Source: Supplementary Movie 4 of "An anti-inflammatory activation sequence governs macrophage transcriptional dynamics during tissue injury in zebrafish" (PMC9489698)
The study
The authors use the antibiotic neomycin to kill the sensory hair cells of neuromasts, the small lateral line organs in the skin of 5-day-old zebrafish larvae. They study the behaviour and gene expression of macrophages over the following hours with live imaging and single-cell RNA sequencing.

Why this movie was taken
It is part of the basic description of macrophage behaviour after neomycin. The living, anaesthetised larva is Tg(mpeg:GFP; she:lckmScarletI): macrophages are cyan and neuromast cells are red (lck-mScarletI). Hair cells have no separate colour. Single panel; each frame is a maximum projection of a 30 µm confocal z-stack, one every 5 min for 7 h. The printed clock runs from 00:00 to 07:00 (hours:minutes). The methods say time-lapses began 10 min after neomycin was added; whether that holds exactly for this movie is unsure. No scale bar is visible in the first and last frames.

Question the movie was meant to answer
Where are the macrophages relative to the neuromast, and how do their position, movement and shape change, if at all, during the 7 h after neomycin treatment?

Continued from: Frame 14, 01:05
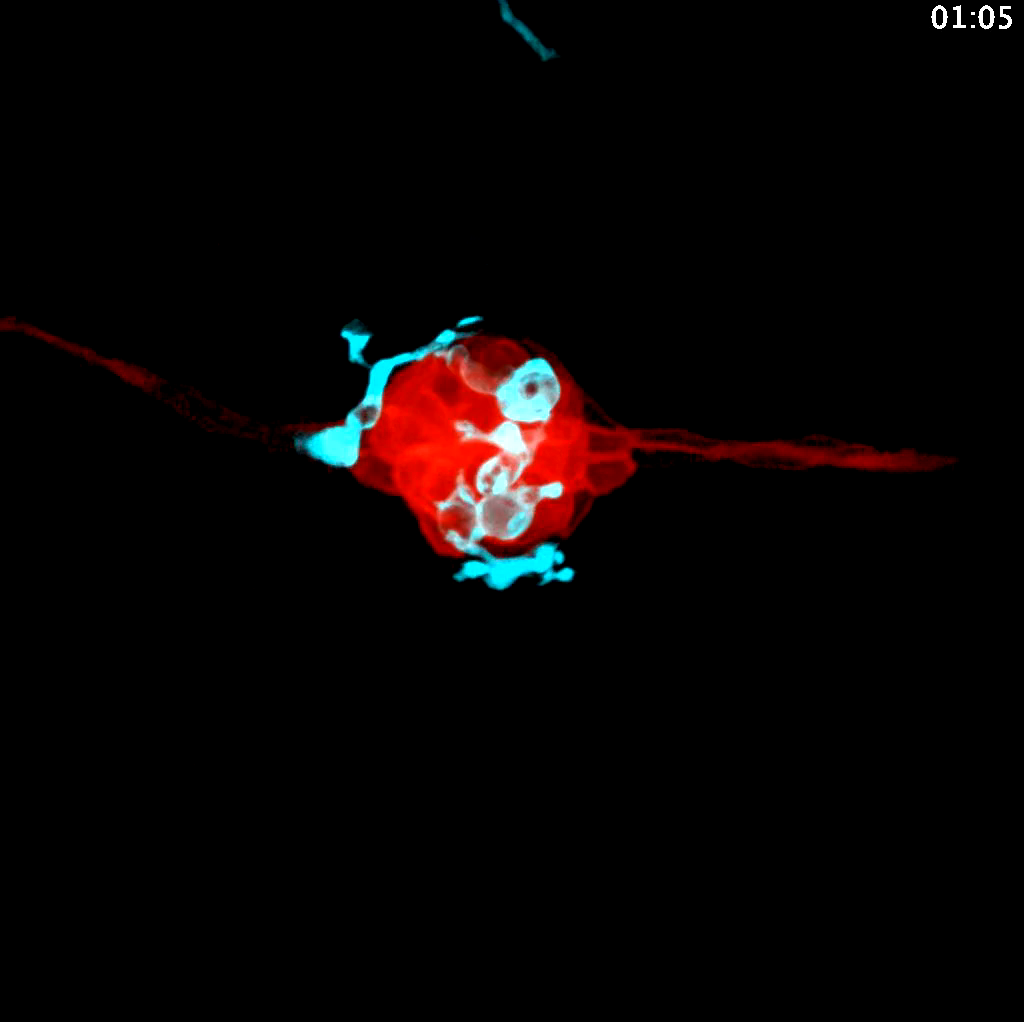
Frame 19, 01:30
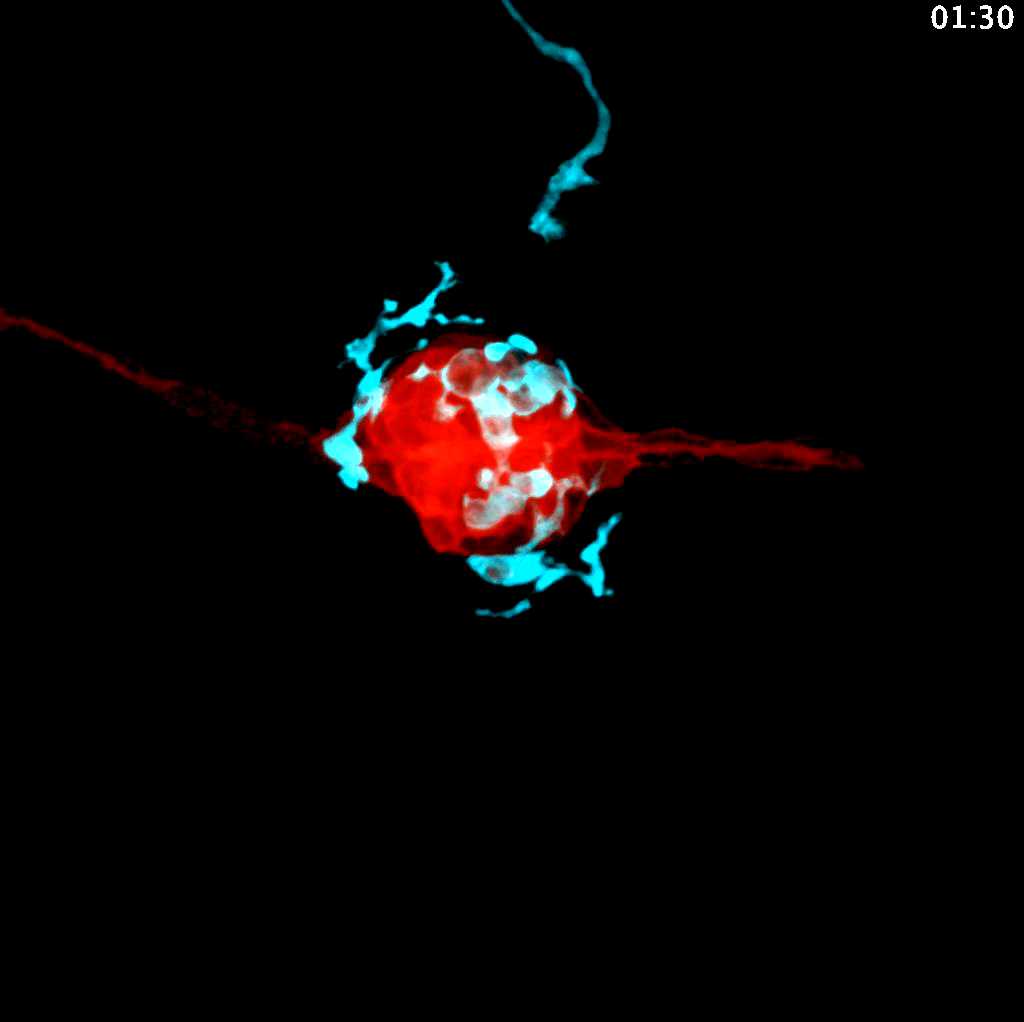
Engulfment now looks convincing, because a macrophage carries a target out of the neuromast. At the lower margin, the smaller mpeg:GFP-shelled sphere is rounded again by 01:10, slides to the rim by 01:20 and sits within the cell body outside the organ at 01:30. There it cannot be organ tissue overlapping in projection, yet the inclusion still carries mScarletI signal, while the surrounding cytoplasm has almost none. It is therefore probably a phagosome holding neuromast-derived membrane, though whether from a hair cell or another organ cell is unknown. The larger sphere stays behind with the middle resident and loses its neat outline, so I probably assigned it to the wrong cell.

The upper resident works in cycles: its thin cup closes by 01:10, the cell compacts at 01:15, and another large shell appears at 01:20. By 01:30 it branches widely and touches or overlaps the middle resident.

Rim cells also extend arms into surrounding skin. The distant macrophage's process, stalled until 01:15, then advances steadily toward the organ, so attraction probably persists. The organ's outline holds.

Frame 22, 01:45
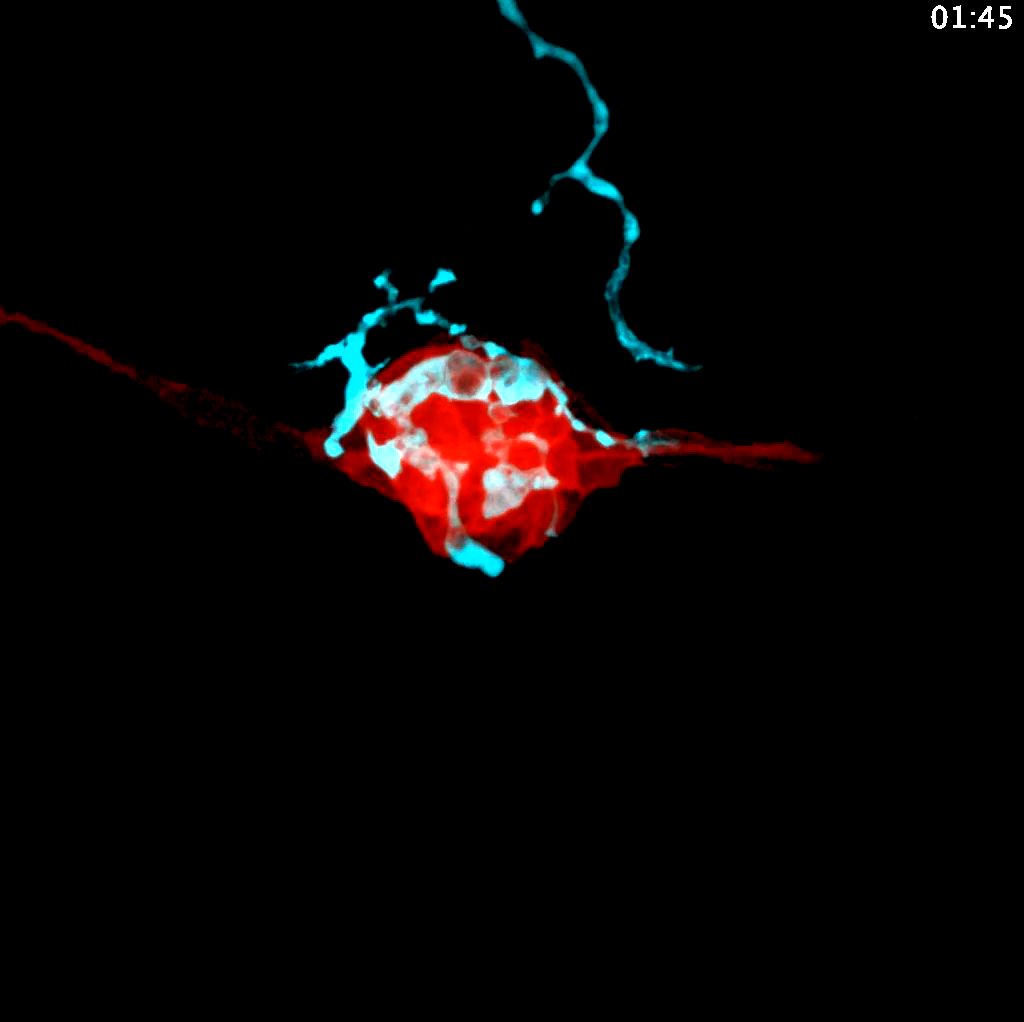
The macrophages keep handling cargo while they reposition, and the lower-margin cell reverses course. It sends a new arm into the organ by 01:35, withdraws its outer branches by 01:40, and by 01:45 its small inclusion sits in the neck at the rim. The inclusion probably travelled with the cell in both directions, which supports a true phagosome but means the earlier exit was not a final departure.

The upper resident drops its bridge to the middle one and spreads along the inner margin around a large sphere. That sphere stays in place throughout, though its shell thins at 01:40, so retained prey is likelier than a ruffle. The middle resident wraps a ring around an mScarletI-bright object, possibly an open cup.

The distant macrophage's first tip stalls and pulls back while a new branch grows quickly toward the strand beside the organ. It is therefore searching rather than homing straight in, and my "steady advance" was too simple. The organ's outline persists.

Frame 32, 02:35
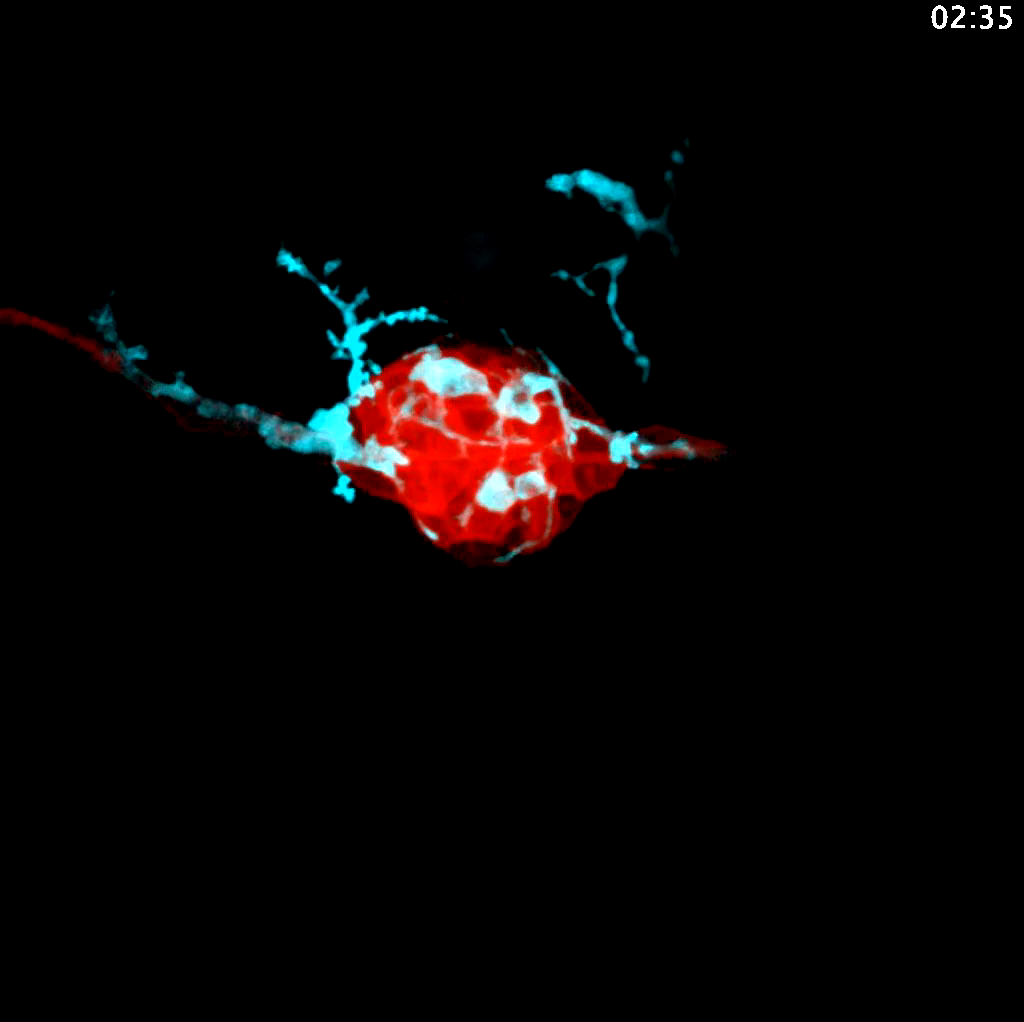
The macrophages reach their greatest presence over the neuromast, then seem to move from capture toward digestion and partial withdrawal. Their spreading bodies and branches overlie about 47% of the organ at 02:00, up from 41% at 01:45, but only about 35% by 02:35. The upper resident's large sphere holds its place through 02:10, then loses its clear outline by 02:20, leaving a compact, bright body by 02:35. Lasting at least 50 minutes before fading fits a phagosome shrinking as its contents are degraded, although release or fusion would look similar.

The lower-margin cell pulls its tail into the organ by 02:00, then shifts toward the flank where the first strand cell arrived by 02:10; its small inclusion can no longer be followed. By 02:35 a long, frilled process stretches from that flank along the interneuromast strand. It appeared within ten minutes, so it could be a macrophage leaving or a newcomer arriving.

The distant macrophage draws its body nearer by 01:55, but then retracts its leading tip and branches in place for 40 minutes. This weakens my inference of persistent attraction: it now looks like local surveying. The organ's outline persists.

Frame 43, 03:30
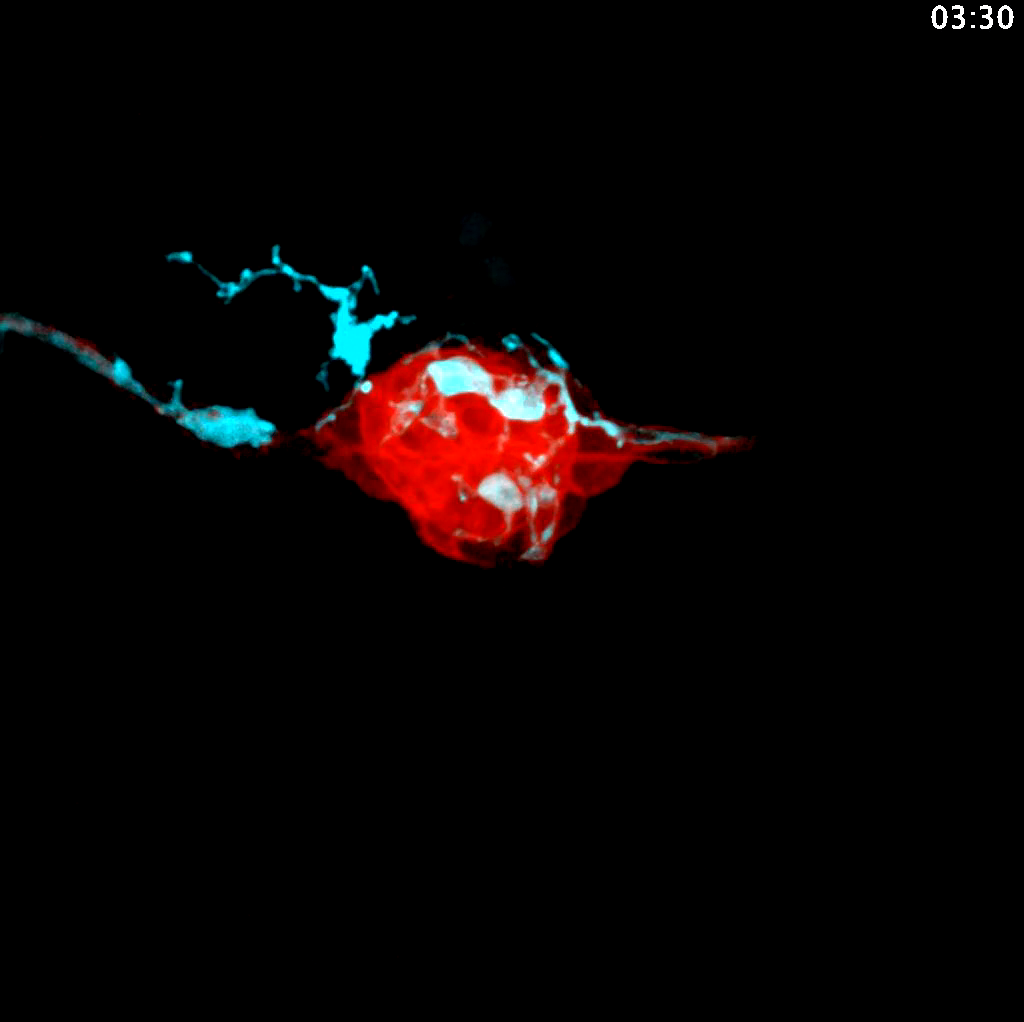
The macrophages now split into leavers and stayers. On the flank, two overlapping cells separate and show that the long process seen at 02:35 belongs to a macrophage that leaves along the interneuromast strand. Its rear stays anchored to the organ through 03:20 while it sends side branches around the rim. By 03:30 those are gone, the rounded rear has pulled clear, exposing bare strand, and the front runs far along it. A long tether followed by sudden rear release suggests adhesion loss and contraction, with the strand again serving as a track.

Its brighter neighbour draws its body off the margin into adjacent skin, keeping long surveying branches. The distant macrophage fades by 02:45 and is gone by 02:55, probably having left the imaged depth without reaching the organ.

The residents barely move: compact bodies with fine processes, consistent with digestion or simple retention. A waning local signal could explain the departures, but the persistent residents show withdrawal is only partial. The organ's outline holds.

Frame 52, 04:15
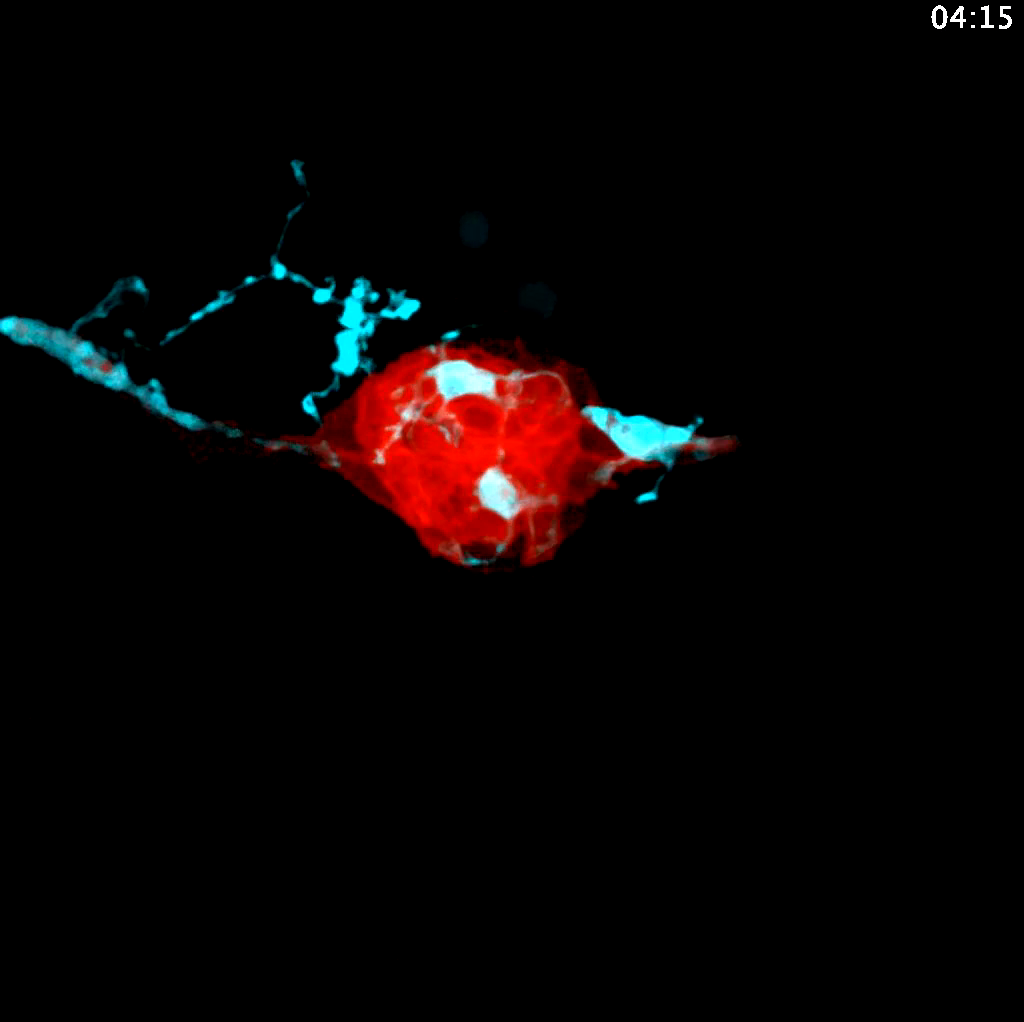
Departure proves neither one-way nor limited to the early leavers. One resident now exits along the interneuromast strand on the opposite flank: its thin arm thickens there by 03:45 and branches into nearby skin by 04:00. Its cell body then follows, and by 04:15 it lies outside the rosette at the strand junction. Leading with a branched front and pulling the body through last resembles the earlier exit, so both strands probably serve as routes, and long residence was not permanent.

The first leaver keeps withdrawing until about 04:00, sending long arms into surrounding skin. By 04:10 a macrophage process runs back along the bare strand to the organ; by 04:15 its tip has thinned while thicker cytoplasm lies farther along. This is probably the same cell returning, though a newcomer could have entered beyond the imaged area. My 03:30 "leaver" may therefore have been patrolling.

The skin neighbour repeatedly probes the organ's edge without entering. Two compact residents remain, their fine processes still contacting or overlying the rosette.

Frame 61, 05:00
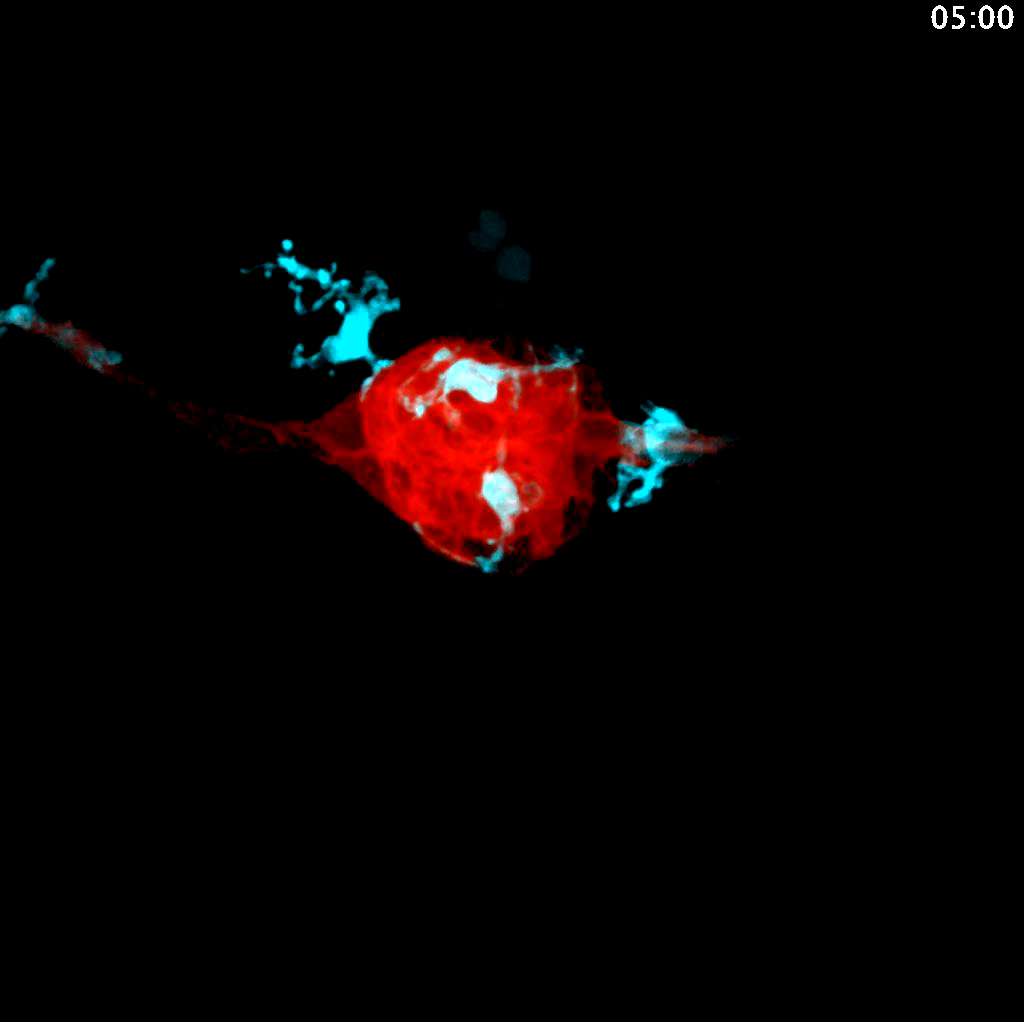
The macrophages have settled into local surveillance: each holds its own territory and moves mainly its processes. The macrophage on the far strand shows how brief visits can be. It withdraws the process touching the organ by 04:20 and has left the imaged area by 04:40, baring the strand, but a macrophage is back on that strand by 04:50. This supports patrolling over permanent departure, though a different cell could have returned.

The former resident does not continue outward as I implied. It lets go of the organ's margin, compacts around the opposite strand, throws out two arms across it by 04:45, then shortens them into ruffles. The skin neighbour loses its longest arm after 04:30 and keeps a short foot at or over the organ's edge from 04:40.

Both residents' bodies stay put while their fine processes reshape along cell borders and the rim. The lower one forms a small ring by 05:00, perhaps a probing cup, but no large shelled spheres reappear, consistent with little bulk engulfment now.

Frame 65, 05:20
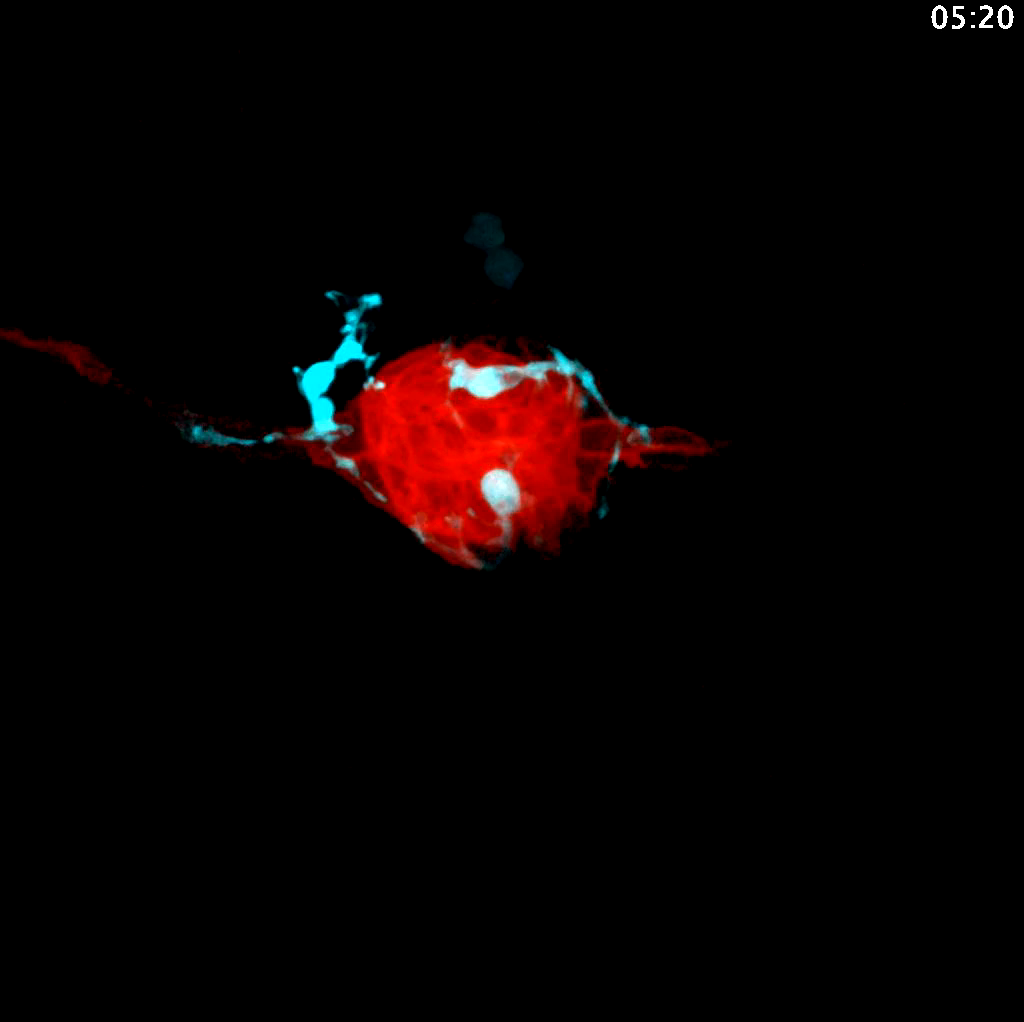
The macrophages redistribute surveillance: as two cells leave the interneuromast strands, their neighbours extend into the vacated space. The former resident pulls in its ruffles and, at 05:05, sends a thin beaded arm back almost to the tip of the upper resident's arm. By 05:10 its body has gone from the junction, with only faint mpeg:GFP farther along the strand. The upper resident then grows its arm around the rim, reaching that junction by 05:15 and branching there, while its own body stays put.

On the opposite side, the far-strand macrophage leaves the field by 05:15. The skin neighbour has already planted a foot on the strand by 05:05; its body follows, and processes spread outward along the strand and back along the organ's margin.

The territories I described at 05:00 are therefore fluid. Mutual repulsion between macrophages could space them, but tip contact is unproven and coincidence remains possible. The lower resident rounds up and loses its small ring, supporting a transient probe.

